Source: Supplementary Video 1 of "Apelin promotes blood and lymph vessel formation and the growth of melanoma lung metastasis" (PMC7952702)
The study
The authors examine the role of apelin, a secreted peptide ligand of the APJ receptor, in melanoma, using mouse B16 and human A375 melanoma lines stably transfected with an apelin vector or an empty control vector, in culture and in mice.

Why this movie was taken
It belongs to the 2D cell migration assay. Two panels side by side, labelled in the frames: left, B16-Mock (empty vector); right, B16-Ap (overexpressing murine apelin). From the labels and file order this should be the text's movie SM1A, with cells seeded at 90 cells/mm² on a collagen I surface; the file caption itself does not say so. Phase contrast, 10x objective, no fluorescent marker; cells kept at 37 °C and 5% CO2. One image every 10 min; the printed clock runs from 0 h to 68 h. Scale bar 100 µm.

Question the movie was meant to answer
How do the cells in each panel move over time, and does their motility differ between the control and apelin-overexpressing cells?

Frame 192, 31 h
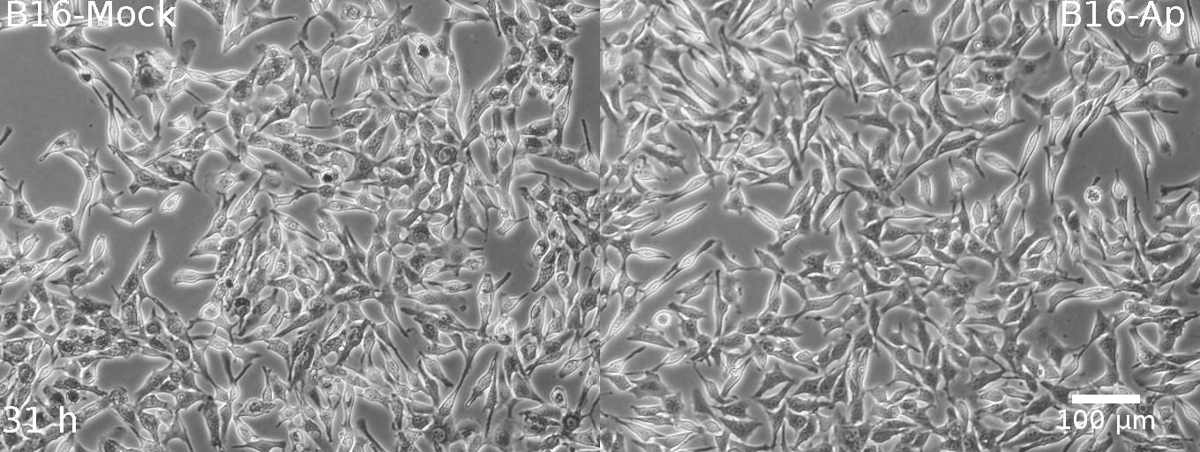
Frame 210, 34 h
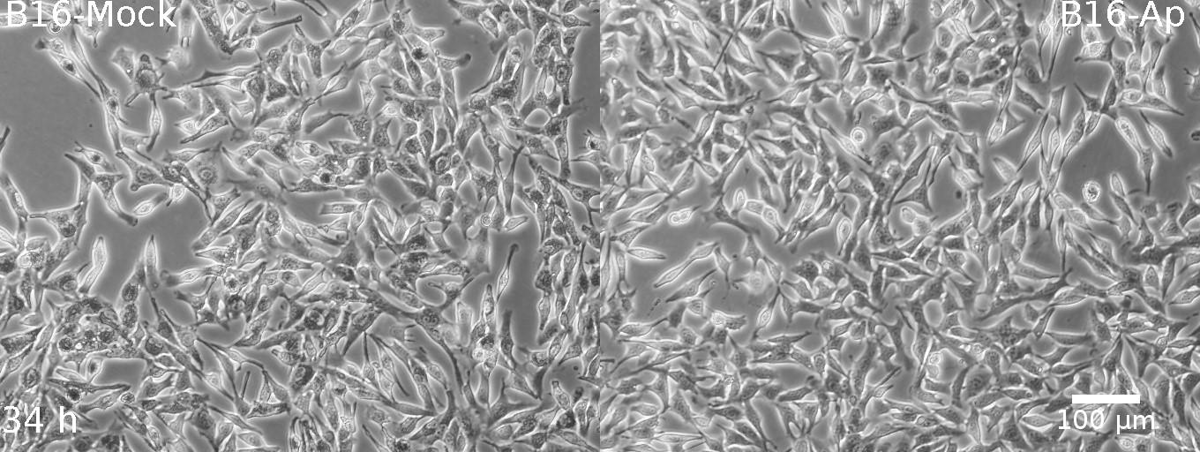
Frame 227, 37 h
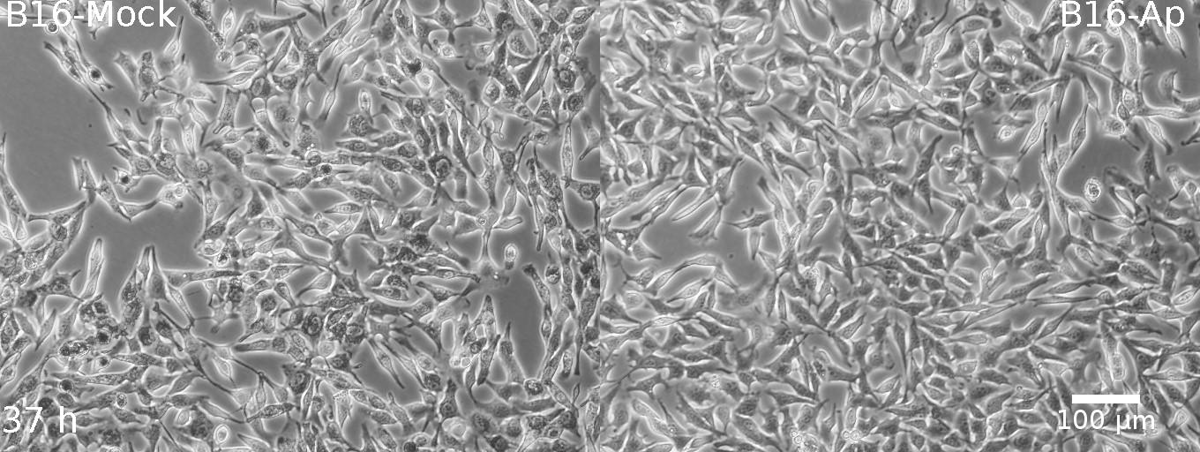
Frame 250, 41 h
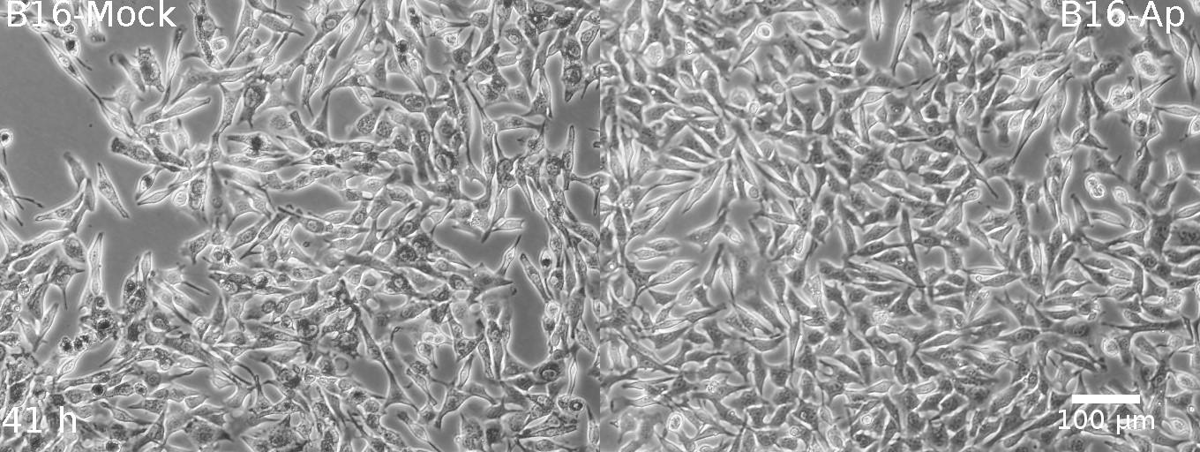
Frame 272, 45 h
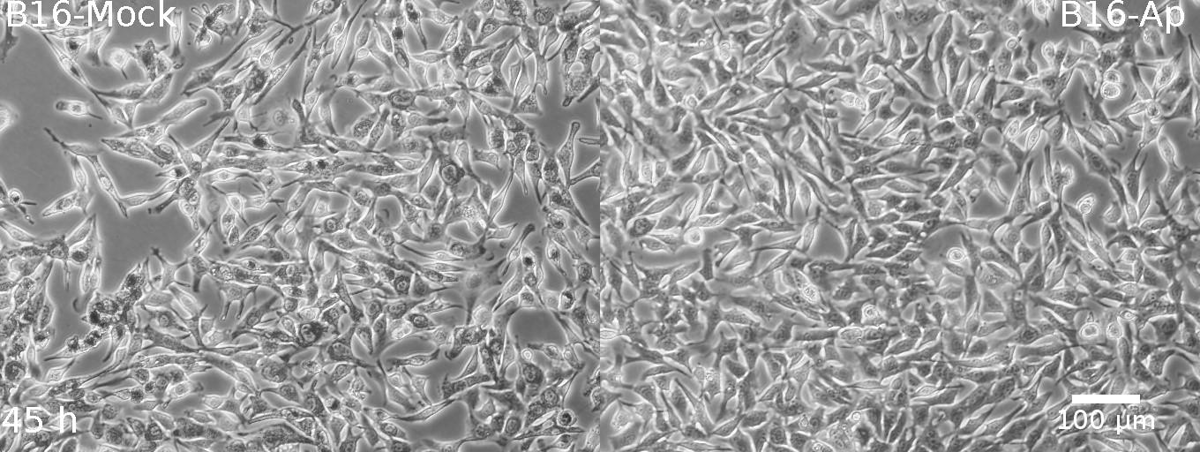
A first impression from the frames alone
B16-Ap cells move faster as the layer closes, instead of slowing with crowding. Seen: B16-Ap local movement rises from about 5-5.5 µm/h with about 9% of the collagen open (31 h) to about 7 µm/h with 1-2% open (45-68 h). Packed control patches move at about 4 µm/h. Known: crowding usually slows cells through contact inhibition and jamming. Inference: the B16-Ap layer stays fluid, perhaps because contacts are weaker, shape fluctuates more, or secreted apelin accumulates and acts on APJ. Lack of free collagen cannot explain the slower control. The values come from local texture shifts, so shape change, cell overlap and division could inflate them, and net shifts over 1.5 h differ less.

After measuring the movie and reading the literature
Apelin melanoma cells keep moving when crowded
In one field of one movie, mouse melanoma cells that overproduce apelin did not slow as their layer closed and sped up by about a tenth from a dip at 28-33 h (18 of 24 sub-areas), while the control cells slowed with culture time, including in the few areas that stayed open.

The missing tests come first: no nuclear label, no antagonist, no second field and no manual scoring of tracks. Everything below concerns one field per line.

The first reader saw apelin-overexpressing B16 cells speed up as their layer closed, while packed control cells were slow. I measured motion over the whole movie after removing stage jitter, using dense flow checked on synthetic shifts and a separate tracker of cell bodies.

The layer stays fluid. Between 31 and 44 h open collagen in the apelin panel falls from about 7% to 1%, yet cells keep shifting, overlapping and rounding up. Ten-minute speed rises from 8.5 to 9.2 µm/h, in 18 of 24 tiles. Cell bodies also move further over 1 h (5.7 to 6.2-6.6 µm/h) and 2 h (4.5 to 5.0-5.2), with stable track survival. The direction is right, but the size is about 10-15%, not 30-40%.

Earlier hours change the meaning. At 16-24 h, with 15-22% open, flow speed was about 10 µm/h, higher than later (only 9 of 24 tiles rise from there); at 10-15 h it matched the late value. By flow, this is recovery from a dip. The tracker disagrees: its 1 h rate at 17-22 h was lower, 5.6, though it then lost more cells. Over 3 h, chained flow barely rises. 'Not slowed by crowding' is safe; 'faster because the layer closes' is not.

The control is a poor contrast for jamming. In this field it begins faster (15 against 9.5 µm/h at 1.5 h) and slows by more than half. The few areas with 40-70% open surface slow about as much; closed areas are slightly slower still. So crowding is probably a minor part. Its cells later look flat, granular and dark, suggesting ageing or deterioration; that is inference. The late gap between lines is about 1.5-fold at 10 min, 1.2-fold over 2 h, and absent in 3 h chained flow.

The paper reports B16-Ap as faster at 48 h by a similar ratio, using 10-minute image velocimetry, independent of seeding density. It plots no B16 time course. Its A375-Ap curve on plastic does rise late; the A375 collagen movie never closes and shows no sustained late rise. Cancer layers that stay unjammed at high density are known, for example U138 glioblastoma.

Apelin accumulation is possible but untested. The decisive test is nuclear tracking at matched density and culture age, with medium exchange and MM54.

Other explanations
1. Slow fluctuation or recovery from a dip in one field. For: speed returns to its earlier level. Against: tracked 1 h rates show no earlier high, though early track loss is greater. 0.45 as the cause of the rise.

2. Inflation by division, shape change, overlap and halos. For: the gap between lines shrinks with lag; overlap is visible. Against: 1-2 h cell-body displacement also rises. Part of the size 0.5; all of it 0.2.

3. Apelin accumulates and acts on APJ. For: APJ present, apelin mRNA 303-fold up. Against: no late rise in the sparse A375-Ap movie; APJ mRNA relatively low. No antagonist in culture; one transfected line. 0.08.

4. Weaker contacts or shape-driven unjamming. Not measured. 0.15.

5. Control deterioration or ageing makes the contrast over time. For: its open tiles slow too; dark granular flat cells. Against: few open tiles; strongly dark objects stay rare (7 at 65 h). 0.6.

6. Stage drift. Similar in both panels and removed; unlikely. Focus change was not measured.

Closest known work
Nearest: PMC9818602 (opened, passages): glioblastoma cells stay unjammed mostly independently of density; U138 is unchanged up to 60 h, LN229 slows with density. Same: cancer cells in a dense layer keep moving in a line-dependent way. Differs: tumour type, no apelin, density set by seeding. Left as new: only that one B16-Ap field does the same, with a rise of about 10-15%.

PMC7952702 (source, opened): same movie and type of measure; apelin line faster at 48 h; no B16 time course or confluence analysis.

PMC9577106 (opened, passages): compression makes 4T1 cancer cells more fluid and MCF10A immobile, needing E-cadherin. Same: more motion under crowding. Differs: external pressure, coordinated motion.

PMC9912982 and PMC4147335 (openings of abstracts only): apelin/APJ in melanoma and lymphatic cells; no confluent speed there. Searches on B16 density and on apelin in confluent motility gave no direct match.

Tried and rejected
Plain block matching on single frame pairs, not jitter-corrected, was noisy and showed no clear rise. Chained flow at 3 h can drift onto neighbours and was not relied on alone; it shows little trend and no gap between lines. A first tracking script returned no output; a shorter one worked. Dark-body counts stayed very low (7 at 65 h in the control, 0 in Ap), only weak support for deterioration. Track overlays on two B16-Ap fields of view were looked at but not scored manually.

